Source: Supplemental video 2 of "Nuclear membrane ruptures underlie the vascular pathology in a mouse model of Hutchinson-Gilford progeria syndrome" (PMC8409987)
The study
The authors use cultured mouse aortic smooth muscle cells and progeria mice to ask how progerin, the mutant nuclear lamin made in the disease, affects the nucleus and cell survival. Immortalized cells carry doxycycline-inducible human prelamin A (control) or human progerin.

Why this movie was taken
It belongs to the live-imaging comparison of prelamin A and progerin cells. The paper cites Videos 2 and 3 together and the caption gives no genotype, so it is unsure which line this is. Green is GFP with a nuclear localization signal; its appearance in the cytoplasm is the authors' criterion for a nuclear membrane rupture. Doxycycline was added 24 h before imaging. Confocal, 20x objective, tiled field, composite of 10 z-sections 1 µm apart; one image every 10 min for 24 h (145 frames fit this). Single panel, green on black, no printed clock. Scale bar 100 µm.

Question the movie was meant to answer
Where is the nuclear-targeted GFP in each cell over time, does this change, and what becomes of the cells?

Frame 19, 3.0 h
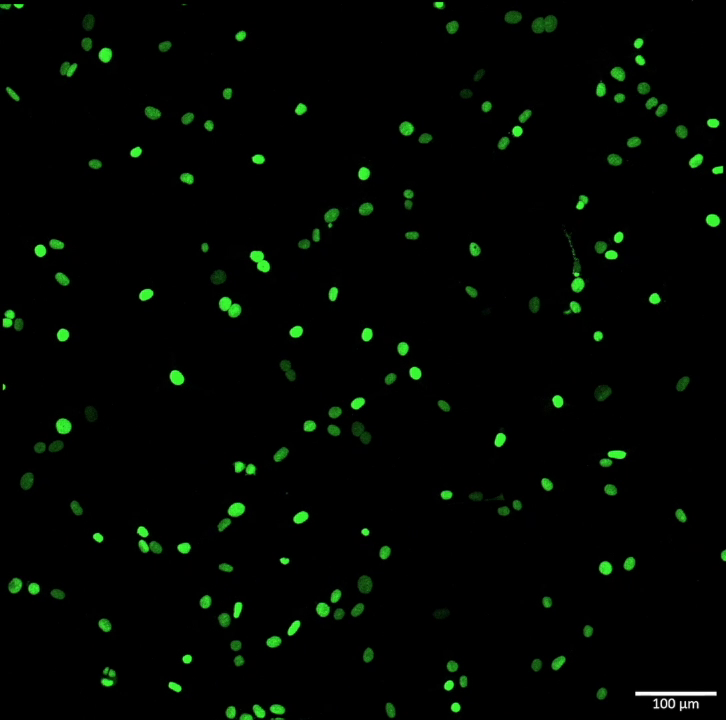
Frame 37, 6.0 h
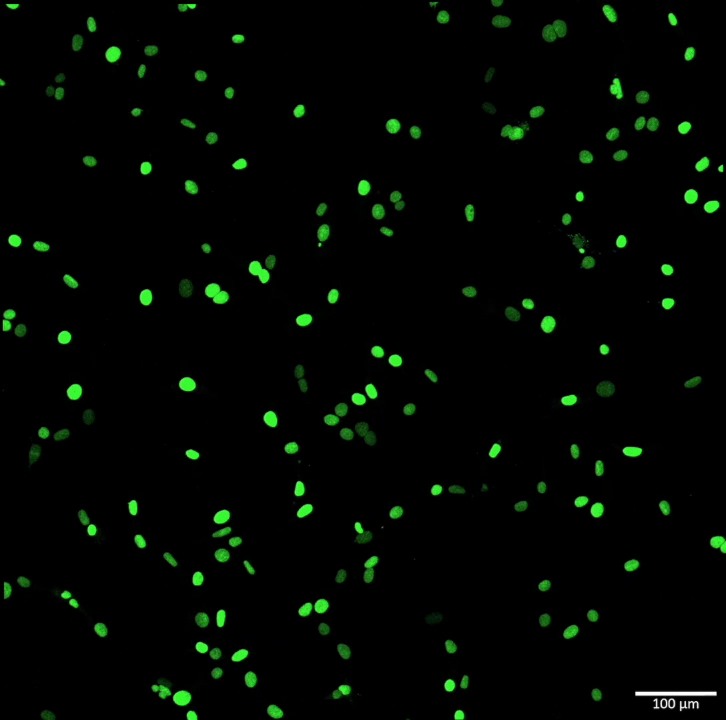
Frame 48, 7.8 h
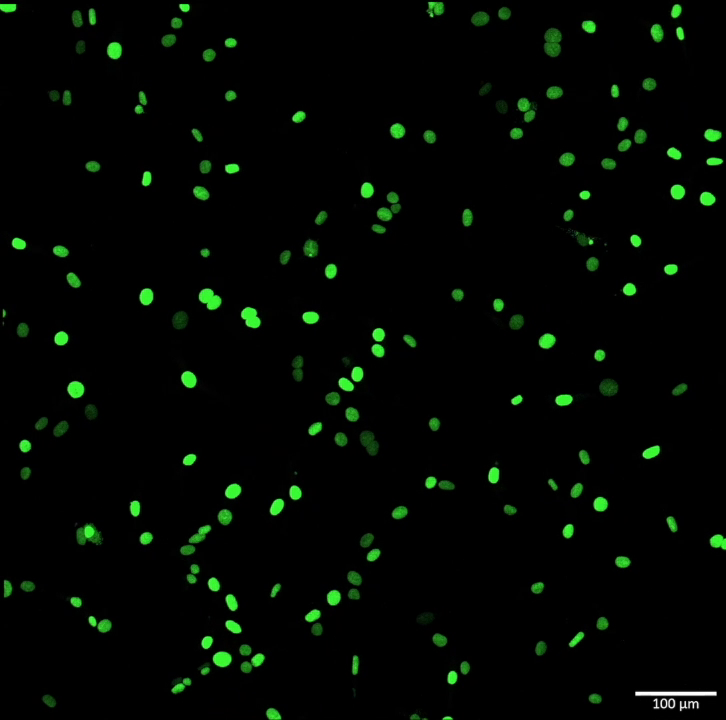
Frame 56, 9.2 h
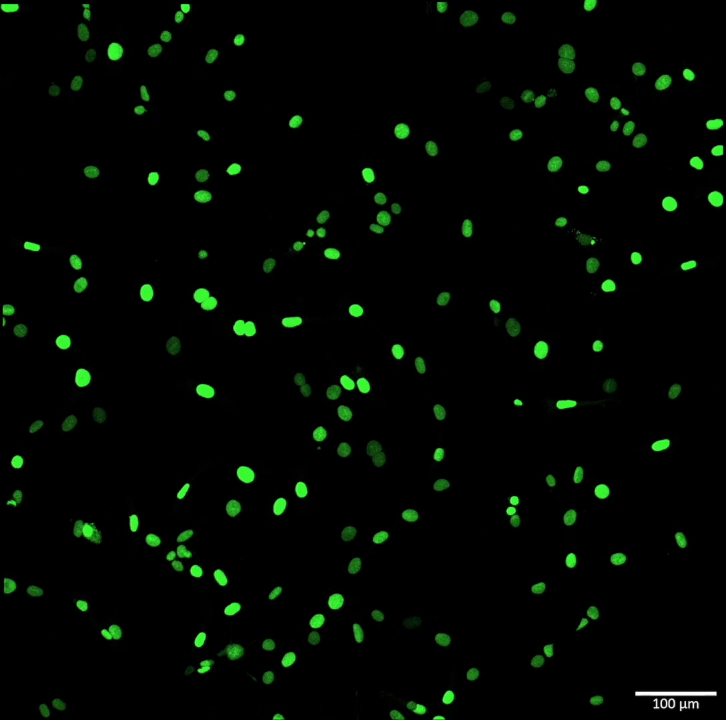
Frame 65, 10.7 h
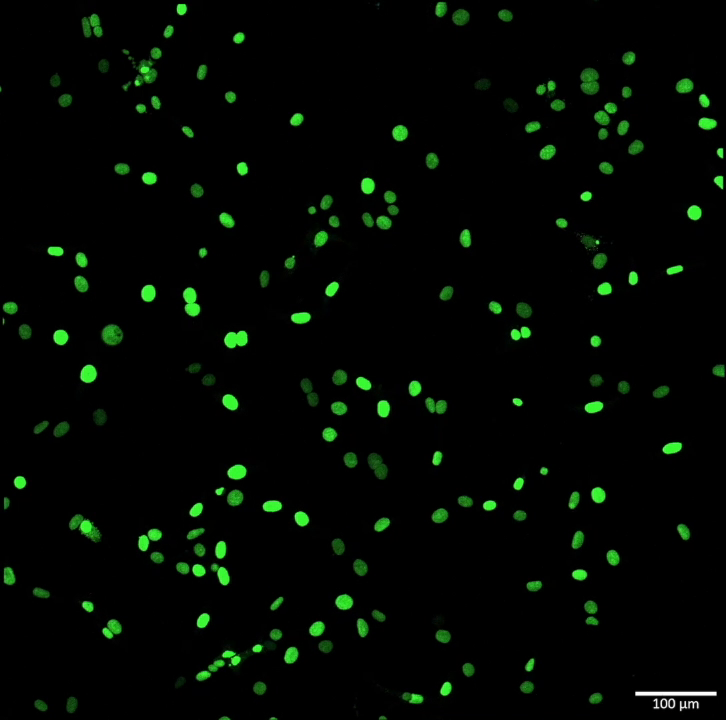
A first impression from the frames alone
A long-lived compact GFP body vanishes in the same 10-min step in which its dim neighbour floods with GFP. A small, very bright body sits almost still from the start of the movie. A dim nucleus comes beside it at about 4-6 h. The body is present at 6.2 h, GFP fills the dim cell and its process at 6.7 h, and the body is absent at 6.8 h while one dim oval nucleus remains. This was first read as an ordinary interphase rupture. The coincidence also allows a small second nucleus to have burst into shared cytoplasm, or GFP to have come from another cell by fusion or uptake of a dying neighbour. If so, not every cytoplasmic GFP flash comes from the main nucleus, which matters for scoring rupture. The shared timing is seen; the transfer is a guess.

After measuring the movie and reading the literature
Bright body moves off as neighbouring nucleus leaks
A small bright body that seemed to vanish when a neighbouring cell filled with green protein had most likely just moved away, while the neighbour's own nucleus leaked and refilled within about 20 minutes, so in this one case there is no sign of transfer between them.

The first reader saw a long-lived bright body vanish as its dim neighbour flooded with GFP, and asked whether GFP had passed between them. In this single event the flood is real; the vanishing is most likely departure.

What cannot be tested comes first. The file has one colour, 8-bit values near ceiling and no membrane, DNA or DIC signal. The body's nature, its attachment and small transfers stay open. Identity across the key step rests on elimination.

The dim nucleus is one daughter of a division at frames 28-32; the body was there from frame 1. In frame 41 GFP spreads through the dim cell, signal outside the nucleus rises about sevenfold, and it is back to baseline by frame 43. The nucleus loses 45% and is back to 101% two frames later. The same measurement on four isolated ruptures in this movie finds a loss of 21-35% and return to 92-98%, four of four, with this body nowhere near. The return here is slightly fuller. Over the next hour the dim nucleus stands about 20% above its earlier level, but its sister, away from the body, is about 17% up, and a third nucleus about 5%. Capturing the whole body should have about doubled it.

In frame 42 a compact object of the same brightness lies 58 um from the body's remnant, the only new interior object of that step. Such arrivals are rare enough that one within 60 px of a given site is expected in about 0.8% of steps. It moves on for six frames to a point about 245 um away, then stays to 24 h. One measurement speaks against identity: in transit its signal is mostly 15,000-19,000, against about 8,300-11,700 before. It falls back to 8,400-10,100 by frames 51-55, which would fit tumbling or smearing during a tiled z-scan, but that is inference. Another bright body hops across the field at frames 86-98.

Contact could still have strained the young nucleus. However, nuclei lie within 25 px of the body in 49 nucleus-frames and none of those shows a comparable leak. One coincidence cannot carry that claim.

The paper already reports transient, repeated ruptures and cites this movie. PMC13761373 describes ruptures in recently divided fibroblasts. Nothing in this event undermines scoring rupture by cytoplasmic GFP. The DIC channel that Methods say was recorded would settle what the body is.

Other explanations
Second nucleus bursting into shared cytoplasm: for, the timing. Against, the body predates the daughter by over 4 h, a like object persists 17 h, no excess gain. About 2%.
Fusion with, or uptake of, a dying neighbour: for, closeness in frames 33-40. Against, the same budget and path. Transfer of a small amount (a few per cent of the body) cannot be excluded with 8-bit values near ceiling. About 3%.
Contact or pulling triggers the leak: for, closeness in frames 33-40 and departure in the same step. Against, of 49 nucleus-frames with a nucleus within 25 px of the body, 0 show a halo above 1,200 (41 involve other times or nuclei), and 4 of 4 control ruptures happen away from this body. About 8%, compatible with (1) and (2).
Early post-mitotic weakness: plausible, but the sister shows no drop in frames 35-54. Untested beyond this pair.
Unrelated object arrives as the body is lost: about 3%; the larger signal in transit is its only support.
Focus loss or a repeated frame: neighbour nucleus stable (22,495 to 22,892), no identical frames. About 1%.

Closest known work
Source PMC8409987 (opened): same transient, repeated, refilling ruptures; does not treat bodies beside a rupturing cell. Nearest other, PMC13761373 (opened; Results read): in mouse fibroblasts, NLS-GFP blebs mostly form within 12 h after mitosis, over 70% of ruptures follow within 25 min of bleb formation, 2.2 ruptures per wild-type bleb. Same: rupture in a recent daughter. Differs: cell type, and a bleb is required there, while I did not score blebs. Abstract only: PMC8657813, PMC8909658. One search for transfer of nuclear GFP by fusion or engulfment found nothing close. Left as new: nothing shown.

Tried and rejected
Bulk transfer by burst, fusion or uptake: rejected for this event on the budget, with sister nucleus and 4 control ruptures. Dropped frame and focus: rejected. A halo detector found the event but also 124 other clusters, many not checked, so gives no rupture rate. The earlier suggestion of a first leak at frame 38 is weak: nucleus down 15% from frame 36, ring 684 against 399-430 in nearby frames, so I no longer count it.

